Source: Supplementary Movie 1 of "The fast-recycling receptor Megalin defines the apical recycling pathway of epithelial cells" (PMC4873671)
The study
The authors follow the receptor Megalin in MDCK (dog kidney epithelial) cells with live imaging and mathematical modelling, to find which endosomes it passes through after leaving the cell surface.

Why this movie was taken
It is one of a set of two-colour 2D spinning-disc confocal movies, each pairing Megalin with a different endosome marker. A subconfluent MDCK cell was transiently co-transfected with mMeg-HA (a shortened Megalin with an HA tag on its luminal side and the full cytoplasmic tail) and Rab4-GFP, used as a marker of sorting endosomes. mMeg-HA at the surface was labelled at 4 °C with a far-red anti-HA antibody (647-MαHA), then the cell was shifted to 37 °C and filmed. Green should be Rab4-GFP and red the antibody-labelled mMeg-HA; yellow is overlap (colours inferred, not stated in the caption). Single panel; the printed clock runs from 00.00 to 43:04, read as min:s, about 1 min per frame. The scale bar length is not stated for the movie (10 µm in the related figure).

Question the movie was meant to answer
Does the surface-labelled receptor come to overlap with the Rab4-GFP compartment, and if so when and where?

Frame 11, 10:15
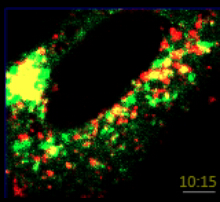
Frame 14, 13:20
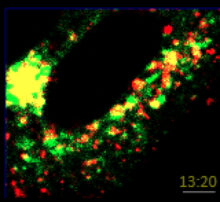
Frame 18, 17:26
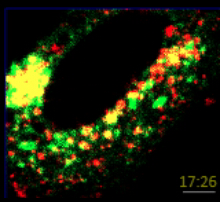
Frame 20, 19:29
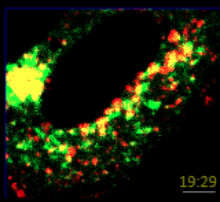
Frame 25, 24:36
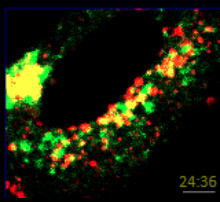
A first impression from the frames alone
A Rab4 body stays in one place for over half an hour and repeatedly contacts receptor without filling with it. A compact or patchy, receptor-poor Rab4 body is present at nearly the same spot in essentially every frame from about 08:12 to the end, while endosomes around it regroup each minute. Receptor or mixed puncta lie at its edge around 26–33 min, it is cleaner at about 34–35 min, and a small double-labelled lobe sits on its side from about 40 to 43 min. Most of the body stays receptor-poor. The notes describe a shorter-lived example on the other side of the cell, so this may be a class: an anchored Rab4 compartment that receptor endosomes touch but do not load. It could be a recycling domain emptied as fast as it fills, a compartment for other cargo, or an aggregate caused by Rab4 overexpression.

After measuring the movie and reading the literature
A fixed Rab4 patch stays mostly receptor-free
In one cell a patch of Rab4-labelled membrane stayed in nearly the same place for at least 25 minutes with little of the labelled receptor on it, but receptor spots met it no more often than chance would give and sometimes covered up to half of it.

The tests that would decide this finding (fast imaging, bleaching the body, a second cargo, endogenous Rab4) cannot be run here, and the test of contact came out against it.

Megalin taken from the cell surface passes through Rab4 endosomes on its way to the recycling compartment beside the nucleus. The first reader noticed one Rab4 patch that stayed put and seemed to be touched by receptor without loading. The patch is real, in one cell. It is found in 35 of 35 frames from frame 9. From frame 18, in 26 of 26 frames, its centre varies by only 1-2 pixels. Between frames 9 and 17 it is patchy and its outline overlaps poorly from minute to minute, so about 25 minutes of continuous identity is supported and 35 is not.

It carries less receptor than other Rab4 objects of similar size in 32 of 35 frames. Any single frame is unremarkable, because 21% of those other objects are as poor; what stands out is that this one remains so. Nor is it always clean: more than a quarter of it is red in 9 of 35 frames, and in five frames between 24 and 33 about half of its inner part is red, nearly gone by frames 34-35.

Repeated, meaningful contact is not supported. The same outline placed elsewhere nearby meets receptor at least as often, and receptor images from other minutes cover the body as much as the true ones do. A receptor-only spot also sits still, so staying in place is not special to Rab4.

The other movies do not repeat the full claim. A TfR-GFP cell has two long-lived satellite bodies, but receptor outside its main mass is so sparse that 89-91% of other small TfR objects have as little or less. I saw no free body of this kind in the Rab11 movie, and the 3D movies cannot resolve one.

The likeliest reading is a slow-moving Rab4 cluster that receives little labelled receptor. Overexpression, passage between frames and faint receptor under the display floor all remain open.

The paper plots receptor reaching about half of the Rab4 area (Fig 3b, Supplementary Fig 4b), which already implies receptor-free Rab4 membrane; I found no passage on single bodies. The nearest published behaviour I opened is RAB4B-positive endosomes that touch early endosomes and leave unfused (PMC10511057). What is left as new is one persistent, receptor-poor body in one cell.

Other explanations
(a) Rab4-GFP overexpression effect or aggregate, about 20%. For: transient electroporation; green at the site stays at 131-136 at both ends of the movie while other cytoplasmic green falls from 36 to 22. Against: its outline changes each minute and it was dim and fragmented in frames 12-17. The TfR satellites show that long-lived bodies also occur with a membrane-protein marker, but that marker is overexpressed too, so they do not settle it.
(b) Fast receptor passage between one-minute frames, about 12%. For: core red at 41-56% in five frames and 0-2% in frames 34-35. Against: no excess over red from other frames at the same place. Not excluded.
(c) Different Rab4 endosomes replacing one another, about 8% for frames 18-43 and more likely for 9-17. For: overlap 0.44 early. Against: 0.63-0.64 later, with a matched-rule median of 0.60 for the body against 0.46 for other objects over frames 9-42.
(d) Faint receptor hidden by the clipped display: not excluded; it would change 'poor' to 'low', not the contrast with Rab4 membrane at the same scaling.

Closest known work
Nearest opened: PMC10511057 (MON2 and Wntless; passages). Same: structures positive for MON2 and RAB4B touch SNX3 early endosomes and leave without fusing. Differs: the Rab4 structure moves, HEK293 cells, no long-lived fixed body and no receptor pulse. Left as new: one fixed Rab4 body, at least 25 min, staying poorer in receptor than its neighbours; contact itself is not a new finding here because it is at chance.
PMC9359993 (FERARI; passages opened): Rab5 and Rab11 vesicles kiss-and-run on SNX1 sorting networks, with residence times at 4 s (HeLa) or 7 s (worm) intervals and cargo flow. This movie cannot see that time scale.
PMC4873671 (source paper; passages opened): partial-occupancy plateau.
PMC11567898 and PMC7202783: search results only, not opened.
From memory, untested: separate Rab4, Rab5 and Rab11 domains, and static versus mobile early endosomes; searches 24, 28 and 29 did not return those papers.

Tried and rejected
Specific repeated contact: not supported. Receptor avoidance beyond local background: not supported; the body is poor relative to other Rab4 membrane, ordinary relative to nearby cytoplasm. TfR satellites as a repeat of receptor-poorness: I first read them that way and withdraw it, since 89-91% of other small TfR objects have as little red or less. Rarity in single frames: rejected, 21% of size-matched Rab4 objects are as poor. Whole-movie identity from frame 9: weak. Immobility as special to Rab4: rejected. Duplicate frames: none. Following the body in 3D: not possible. The body was chosen because it looked receptor-poor, so its ranking is partly selected.

